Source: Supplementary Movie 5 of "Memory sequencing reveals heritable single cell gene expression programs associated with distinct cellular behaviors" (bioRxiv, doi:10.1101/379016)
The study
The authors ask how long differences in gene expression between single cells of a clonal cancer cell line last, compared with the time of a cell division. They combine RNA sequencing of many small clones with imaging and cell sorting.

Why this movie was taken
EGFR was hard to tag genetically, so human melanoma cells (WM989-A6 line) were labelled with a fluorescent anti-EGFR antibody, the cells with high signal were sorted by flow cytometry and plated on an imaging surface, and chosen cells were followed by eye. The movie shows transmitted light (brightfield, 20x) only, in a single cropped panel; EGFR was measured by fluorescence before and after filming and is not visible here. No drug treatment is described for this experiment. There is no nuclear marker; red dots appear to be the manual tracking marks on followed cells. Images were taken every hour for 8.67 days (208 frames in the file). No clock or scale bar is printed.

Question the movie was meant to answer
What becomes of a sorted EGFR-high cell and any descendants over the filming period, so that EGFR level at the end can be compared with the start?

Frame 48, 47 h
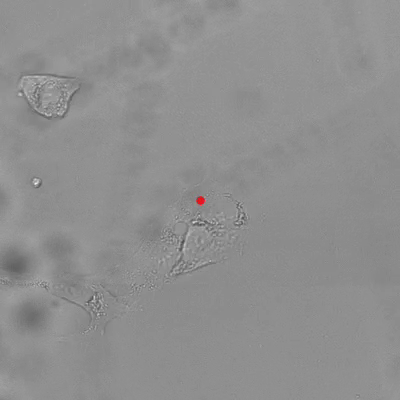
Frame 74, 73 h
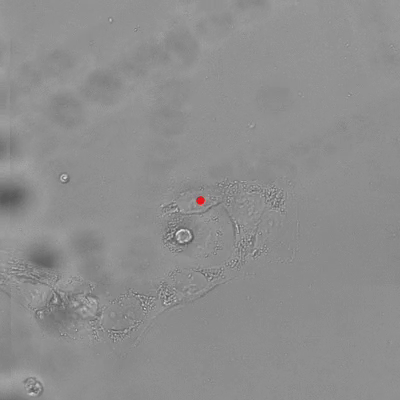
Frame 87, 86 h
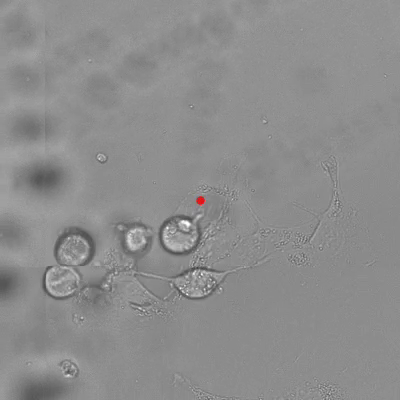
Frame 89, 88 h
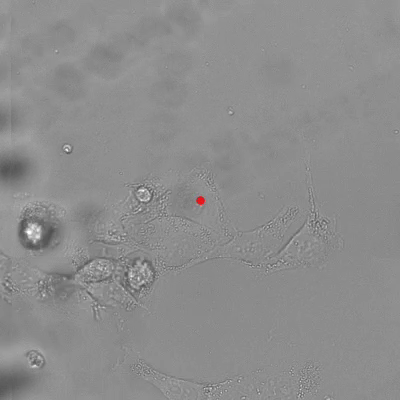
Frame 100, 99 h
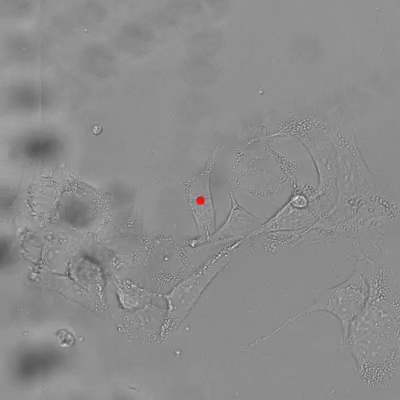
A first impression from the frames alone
A neighbour may engulf a live or dying rounded cell while it is itself round. Seen: at 59 h a large rounded cell touches a smaller bright sphere. The notes record that the large cell stays round from 58 to 63 h and flattens without visible division. From 64-65 h a flat cell in this place holds a sharply bounded bright sphere among its granules, somewhat smaller than the sphere that touched it. Known: rounded mitotic cells can be taken into neighbours (entosis), and dying cells can be engulfed. Inference: the inclusion may be a colony cell, possibly a fresh daughter, rather than a vacuole. If so, a branch of the sorted lineage could be lost inside another cell and be missed when survival or EGFR is scored. The small granular body seen at 54-56 h is a rival source.

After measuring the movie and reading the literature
Melanoma cell keeps a swallowed body through division
In one melanoma colony a cell probably swallowed a small dying cell, not the neighbour touching it, and the single remnant could be followed for about 60 hours, ending up in one of two daughter-like cells both times that its tracked host rounded up.

First, what fails. The first reader suspected that a rounded cell swallowed the bright sphere touching it at frame 59. At 60-62 there are two small spheres and one large round cell; the lower sphere is a flat cell at 63 and the one under the red dot is flat by 66. Both are accounted for, so the proposed prey was not eaten. The tests that would prove engulfment of anything (membrane and DNA labels, lysosomal dye, z-stacks, faster frames) cannot be run on this file.

Still, the inclusion is real. The large cell, the only such body in the field, flattens by 65 with a textured sphere of about 16 px among its granules. The better source is the reader's own rival: a granular, dying-looking body of 18-21 px that arrives at 55, overlaps the tip of a spread cell at 57 and is not seen outside after 58. Contact thus began before the host rounded. The link is inferred, since three bodies are entangled at 58.

The later fate was not in the reader's note. The body shrinks from about 15 to 11-12 px over 60 h (48 fitted frames of one object, a few misfits), where a swelling empty vacuole would grow. Its host rounds three times. The first rounding (58-64) shows no division. At 87-88 the body is inside the round host and then in one of two adjacent bodies. At 111-112 it is inside the round host and then in one of a pair joined by a bridge. So one division is seen and one inferred. Against a single line of hosts: the sphere overlaps another rounded cell at 96-97, may protrude at 116-117 and is lost from 126 to about 140. A similar body in one of two touching round cells at 155 is not counted.

The likeliest cause is ordinary non-professional phagocytosis of a dying cell (70%, untested). Melanoma lines are known to do this (PMC10453162); mitotic entosis, with the dividing cell as prey, is also known. What remains new is one case of a remnant followed for days in a host that divides. Fig. 2, Supplementary Fig. 6 and the passages read in the source paper do not report it. My literature searches covered titles and abstracts only. No repeat was seen in Movie 4, sampled by eye; Movies 1-3 cannot test it. Nothing here shows that a branch of the scored EGFR lineage was lost, and the interest is low.

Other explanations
1. Engulfment of the touching sphere or a fresh daughter (the first reader's lead, entosis-like). Against: 2 of 2 small round bodies flatten as separate cells by 63 and 66. For: hidden overlap in hourly frames. About 7%.
2. Vacuole or condensed compartment formed inside the host, for example after a failed mitosis. For: no division seen over about six hours of rounding, and irregular contents at 60-64. Against: full size and textured when first clear, then shrinks. About 14%.
3. Debris or a small cell stuck on top. For: no z-stack; free debris drifts in this field (51-52); overlap with a second cell at 96-97; refractile at 116-117. Against: enclosed by the host outline at 87, 88, 111 and 112. About 8%.
4. Stitching or display artefact. Against: it moves with cells over tens of frames. Below 1%.
That uptake happened while the host was round is not supported: contact and overlap begin at 57, when the host is spread. Completion during rounding is not excluded.

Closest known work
Nearest opened: PMC10453162 (first 12,000 characters). Human melanoma lines engulf dead cells of their own kind, 2.2-13% cell-in-cell structures in adherent culture. Same: melanoma host, dead prey. Differs: prey killed by heat and fixed at 5 h, so no fate over days or through division. Left as new: one remnant followed for about 60 h and through one seen and one inferred division.
PMC5505699 (opened, passages): mitotic cells or new daughters enter adherent neighbours by entosis. Differs: the prey is the dividing cell; here the prey looks granular and dying.
PMC6695441 (opened, passages): 21 normal lines take up necrotic cells. Differs: no passage returned on division.
PMC9816111 (abstract only): engulfed nuclei inside dividing cells, with lengthened mitosis and cytokinesis defects. Same: a dividing host with an internal cell, so that part is known. Differs: mutant mouse cortex.
PMC10669708 (abstract only): vacuole persists for hours after digestion in senescent cancer cells. Differs: here the host divides and the remnant lasts days.

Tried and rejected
A first circle fit with loose limits gave nonsense diameters (6-8 px) for several bodies; repeated with size limits, where 70-72 and 107 still failed. Phase correlation of the background was too noisy to use. No repeated frames in the event window: low frame differences all fall before frame 39. A family tree of all cells at 58-62 could not be built at one frame per hour. Identity from 126 to about 140 was lost; later frames (143-178) show a similar body beside a second granular body, which may be another uptake but is not shown. A systematic count in Movie 4 was not done.

